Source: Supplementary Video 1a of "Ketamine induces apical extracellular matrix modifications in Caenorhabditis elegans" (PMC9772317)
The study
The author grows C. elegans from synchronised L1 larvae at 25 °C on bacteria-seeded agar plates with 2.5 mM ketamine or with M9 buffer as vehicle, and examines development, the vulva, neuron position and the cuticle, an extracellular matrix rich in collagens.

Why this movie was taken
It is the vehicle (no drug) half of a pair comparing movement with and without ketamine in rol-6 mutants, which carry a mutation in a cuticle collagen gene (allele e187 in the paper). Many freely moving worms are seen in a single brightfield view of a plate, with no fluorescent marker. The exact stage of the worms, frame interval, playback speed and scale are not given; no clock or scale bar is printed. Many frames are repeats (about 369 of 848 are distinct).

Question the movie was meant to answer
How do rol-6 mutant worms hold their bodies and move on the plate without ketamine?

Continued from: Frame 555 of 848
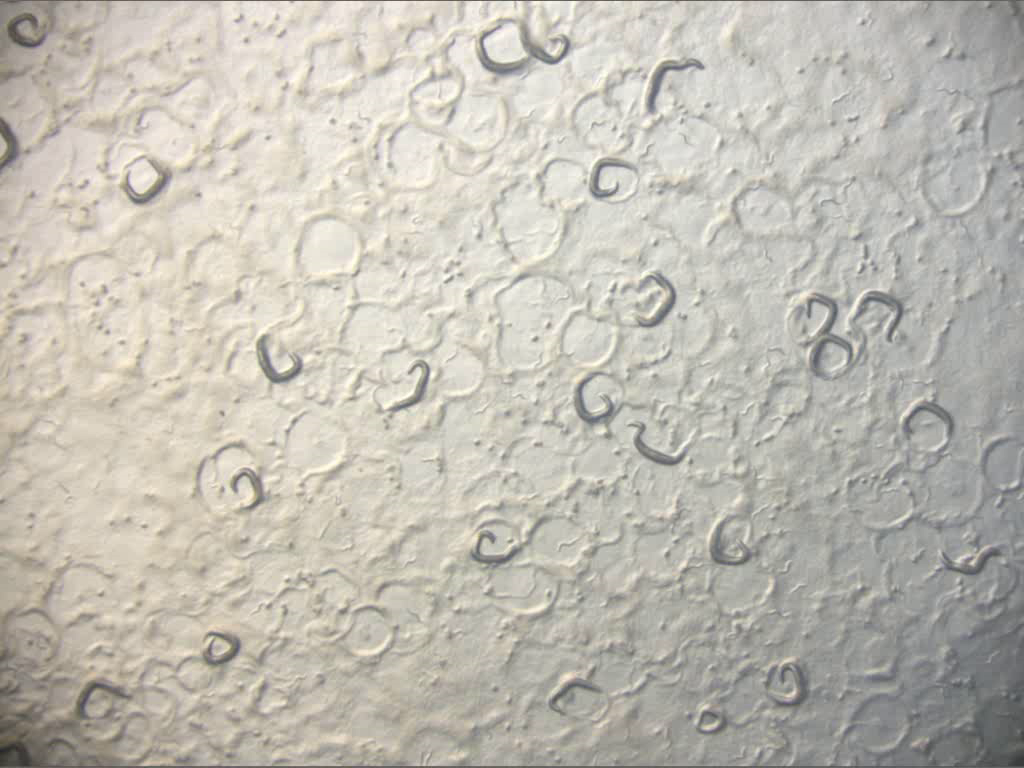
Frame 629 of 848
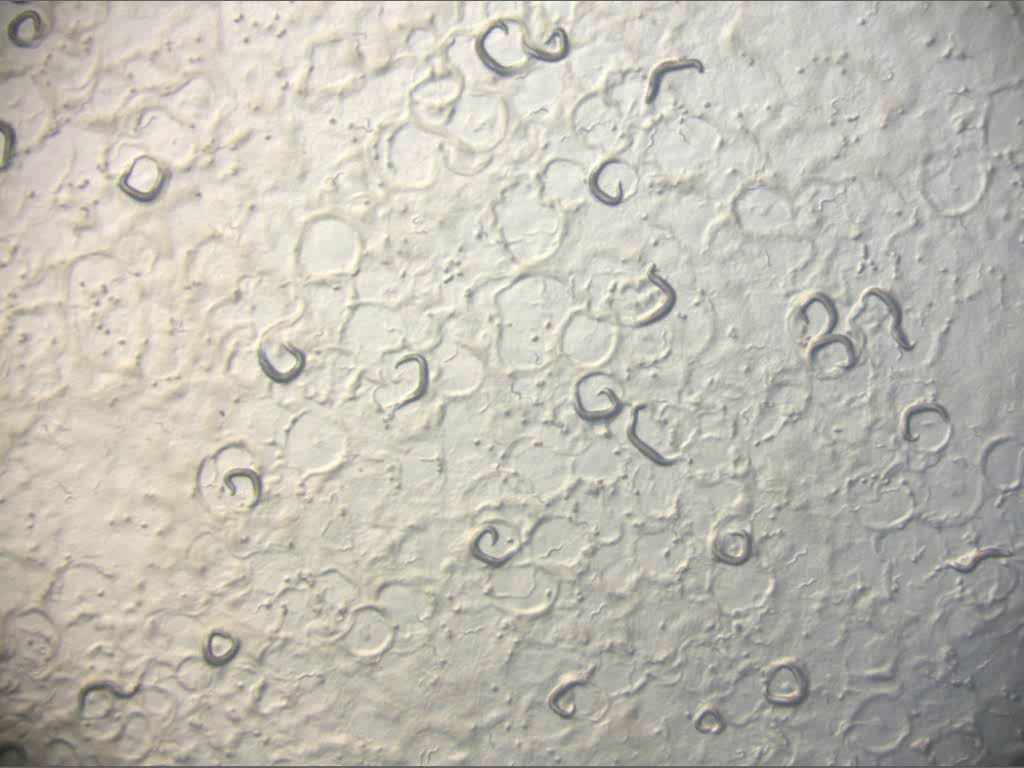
The worms keep driving their bodies around their own curves, and the straight-sided, cornered coils seen earlier prove reversible. The coil below the top of the field smooths from nearly square into a rounded C, so at least that worm's corners were passing postures, not permanent kinks in the mutant cuticle. Shifting muscle activity probably made them, although changing axial twist could look similar.

Circling is clearest in the worm below the right-hand cluster: its left end advances down and curls inward while the opposite side of its ring empties. The outer worm of the cluster also draws its left limb in as its right end advances, but that end now extends downward and flicks outward, leaving the arc. The cluster's lower worm unwinds from a ring to an arch.

The broad V near the centre loses its end hook and becomes straighter, whereas the worm at lower right of centre closes into a ring. Turning is thus biased but adjustable; net travel stays short and axial rolling unresolved.

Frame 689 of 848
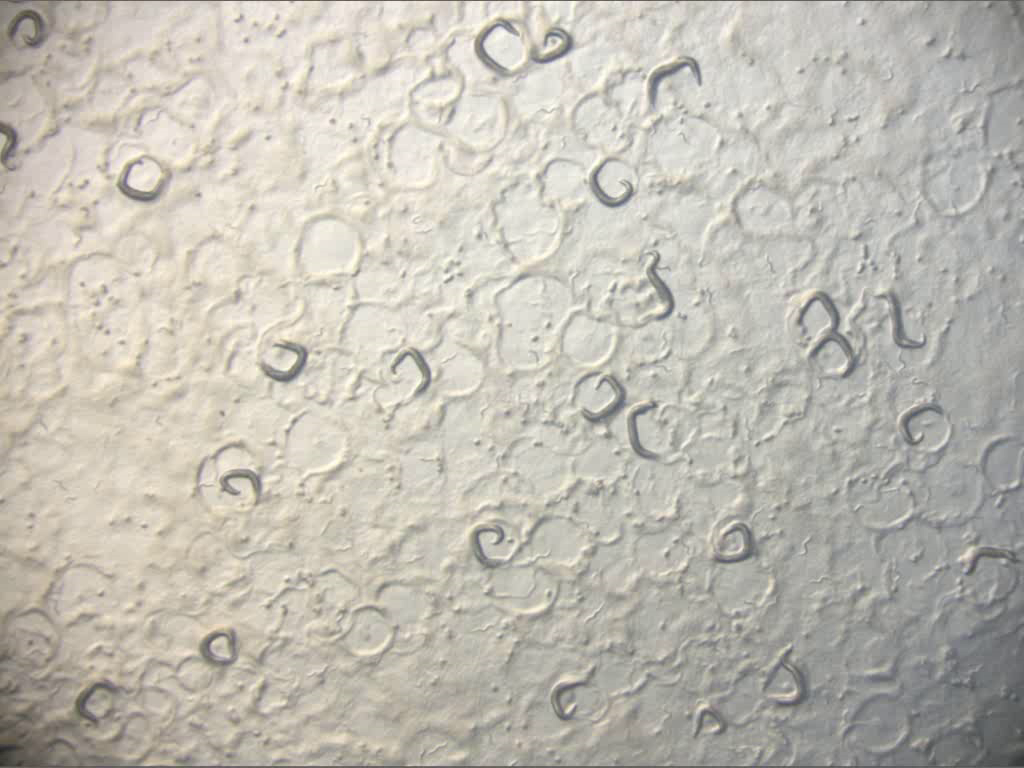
The worms are still turning their bending wave into travel round a curve, and the central pair shows this best. In the coiled worm, the left side of the ring empties as body is fed along the bottom and up the right, while the leading end keeps curling inward. Its neighbour, previously almost straight, sends its upper end over to one side and draws its lower end up behind, re-forming a C. The hooked worm to their left likewise curls its leading end inward as its trailing end is pulled in. A one-sided bend thus returns even after straightening, as a steady helical bias would predict.

The bias can be overridden. The worm above this pair extends its upper end out of its arc, adds an opposite hook and becomes an S. The outer worm of the right-hand cluster withdraws its arched limb and bends its lower end outward. Two lower-right rings open. Reversed muscle activity or a half-roll could explain the side switches; rolling remains unresolved.

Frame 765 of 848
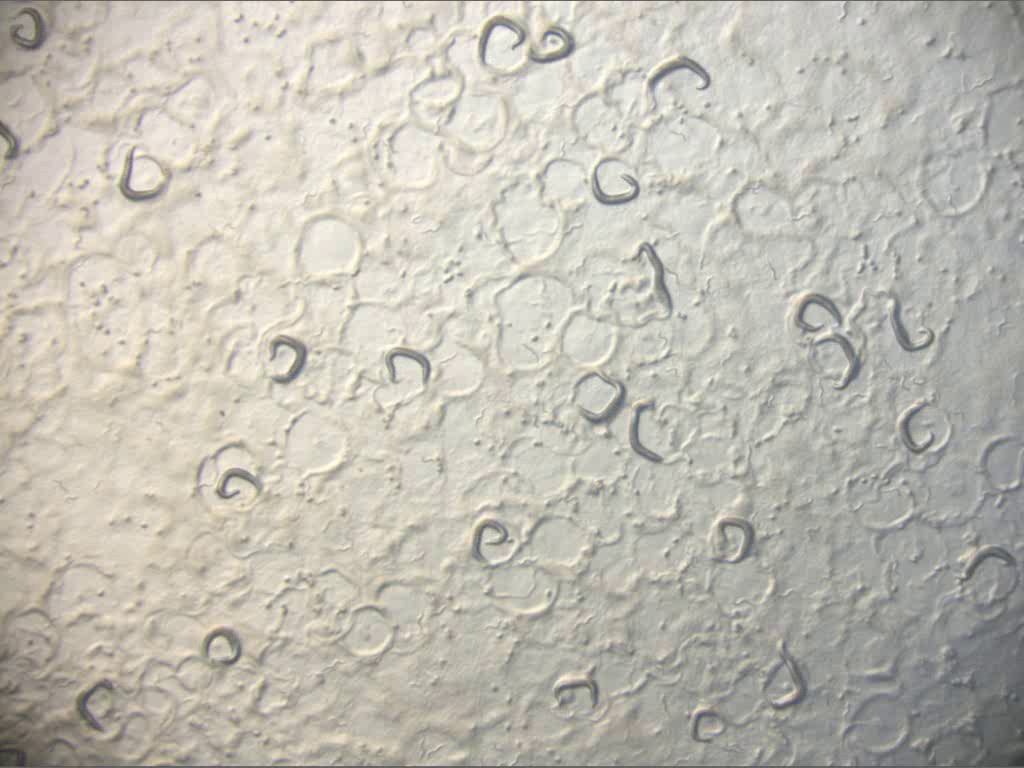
The worms continue to turn muscle work into circular travel, and neighbours do so in opposite senses. The two curled worms left of centre both go counterclockwise: each sends its upper left end over and down while the opposite limb shortens behind. The coil below the middle goes clockwise as its leading end curls round to the right. The hook near the bottom, counterclockwise until now, reverses: its lower limb is drawn up and its right end curls down, carrying it clockwise.

A cuticle twisted in one hand might be expected to favour one sense during forward crawling, and a worm that swaps senses must crawl backward in one of them. But the upper-left coil has gone clockwise and the coil near the right edge counterclockwise since the start, each for most of a full turn or more. Brief reversals are therefore an unlikely explanation for all of the mixture; perhaps the sense of circling is not fixed by the twist alone.

The bias can also lapse. The S-shaped worm above the central pair loses its end hook and becomes almost straight, and the lower worm of the right-hand cluster opens from an arch into a sickle. Its outer neighbour instead curls its lower end up into a J. Net travel remains short and axial rolling unresolved.

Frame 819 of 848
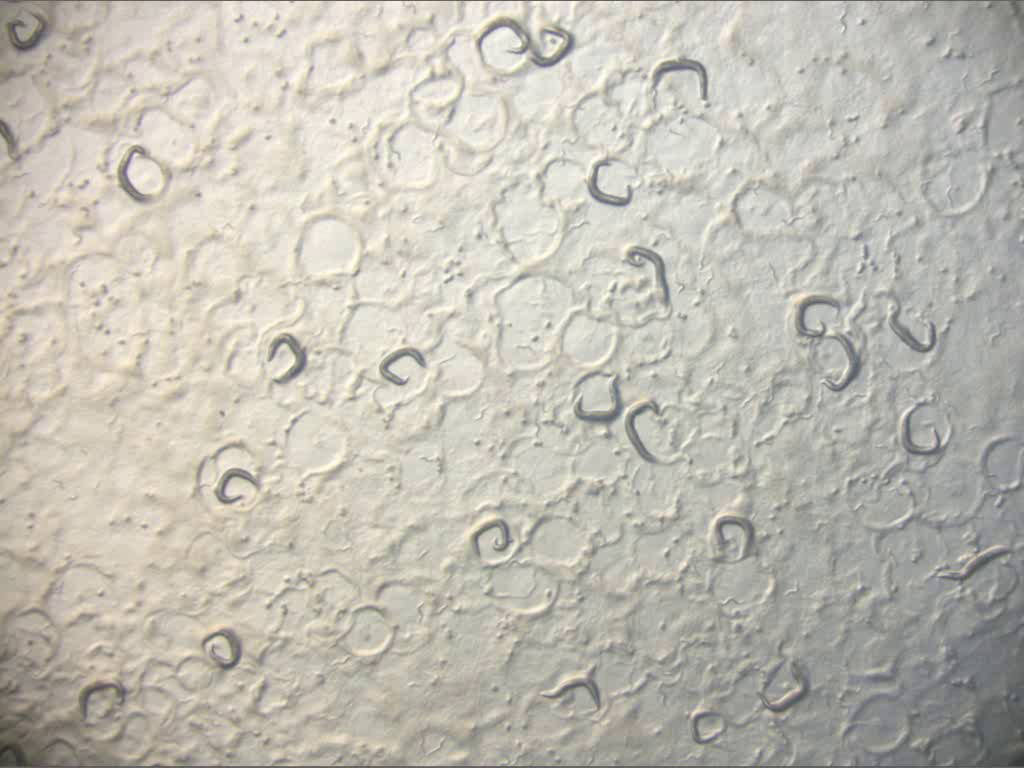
Another worm now slides back along its own curve. The coil of the central pair, counterclockwise a while ago, now slides clockwise: its left side fills as the upper end is drawn back round the ring. Because its leading and trailing ends have exchanged roles, one of its two senses must be backward crawling. Probably the motor circuit switched crawling direction while the helical bias kept the body curved, although uneven uncoiling could contribute.

The worm above the pair, almost straight before, steadily curls its upper end into a tight hook, so one-sided bending returns after straightening. The hooked worm left of centre continues counterclockwise as its right limb shortens.

Others escape their arcs. The right-edge worm sends its left end outward into a shallow S, and the lower hook near the bottom swings its inner end out. Shifted muscle activity or partial rolling could do this; rolling remains unresolved, and net travel stays short.

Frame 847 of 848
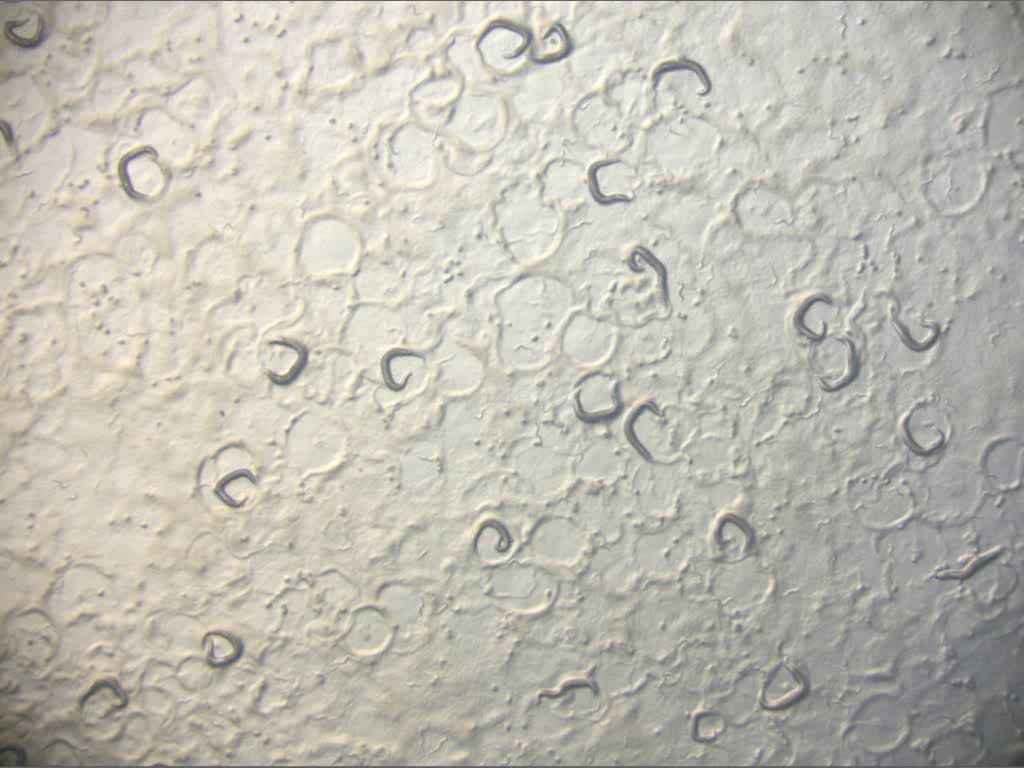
One more worm switches travel direction on the same arc. The leftmost of the two curled worms left of centre, counterclockwise earlier, now slides clockwise: its upper limb is withdrawn as its lower end reaches out behind the bend. Its neighbour keeps going counterclockwise, shortening its upper limb while the lower end curls inward. Probably the motor circuit reversed the wave in one animal while helical twist kept both curved.

Elsewhere, the triangular worm at lower right closes almost into a ring, and the squared arch near the top rounds as its right end curls in, so bends still tighten and corners still smooth. The central pair barely changes.

Overall, these worms stay active but mostly bend and circle locally, as expected for a twisted cuticle; the upper-left and right-edge coils have each made about a full turn in opposite senses without leaving their ring grooves. Axial rolling was never resolved, and any ketamine effect needs the paired movie.

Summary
In *C. elegans*, motor neurons drive alternating dorsal and ventral body-wall muscle contractions, and the cuticle converts this wave into crawling. In rol-6 mutants, other work shows that altered collagen twists the body along its length (PMC13370748), so the wave rolls and steers the animal. The movie has no clock, so times are frame numbers.

At frame 1, about two dozen worms were hooked, coiled or S-shaped among circular tracks in the lawn. By frames 75–277 they were actively bending, and some switched bending side or straightened, so their curves were not fixed. Through the whole movie many fed their bodies round one-sided arcs: the upper-left coil made about one full clockwise turn and the right-edge coil about one full counterclockwise turn. At least six worms reversed along their own arcs, two near frame 200, two during about 383–505, and others after 629, mostly during 689–847. Two worms that had lain against a neighbour slid out of the shared groove (about 250–505). Cornered bends ran along the coiled bodies toward the trailing end throughout. Most worms ended close to where they began. The muscle wave is probably intact, with helical twist redirecting its thrust into turning.

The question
Mostly answered for posture and path. Assuming this is the vehicle movie, untreated rol-6 worms usually hold a C, hook or near-closed ring, and move by sliding round tight local arcs with little net travel. Frames 1, 445, 689 and 847 show these postures; the intervals ending at 331, 505 and 689 show circling best. Frames 139 and 277 show that worms can also form S-shapes or straighten. The second file of the set, by file order the ketamine half, shows open S-shaped worms on winding tracks without rings. That contrast supports this movie being the vehicle half, but it is one plate of each, with different worm numbers.

Rotation about the long axis, the defining roller movement, was never resolved, and neither were its handedness or the heads. Without scale or frame interval, speed cannot be given. Without a wild-type movie, the effect of rol-6 itself cannot be isolated.

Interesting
First, open S-shapes are commoner at frame 1 (by eye about nine worms) than at 847 (three or four), when curled postures dominate. The worms may have been settling after disturbance, such as plate handling. Confidence is low. Scoring curvature over time, with and without a controlled tap, would test this.

Second, worms circled in both senses. Individuals reversed on the same arc, so each crawled backward in one sense, yet others kept opposite senses all movie long. Brief reversals may not explain the mixture, and the twist alone may not fix the circling sense. Confidence is high for the reversed sliding, low for its cause. Higher magnification with a head marker and calcium imaging of the backward-command neuron AVA would test it.

Third, the polygonal look of coils comes from moving corners. In ten well-resolved coils they travelled opposite to the body's motion, and in several a new one passed about every 60–80 frames. This fits an ordinary undulation added to a constant one-sided bend; twist tilting the bends out of plane could contribute. Confidence is high for the travelling corners, moderate for the mechanism. Muscle calcium imaging with a stripe marker along one side of the body would test it.

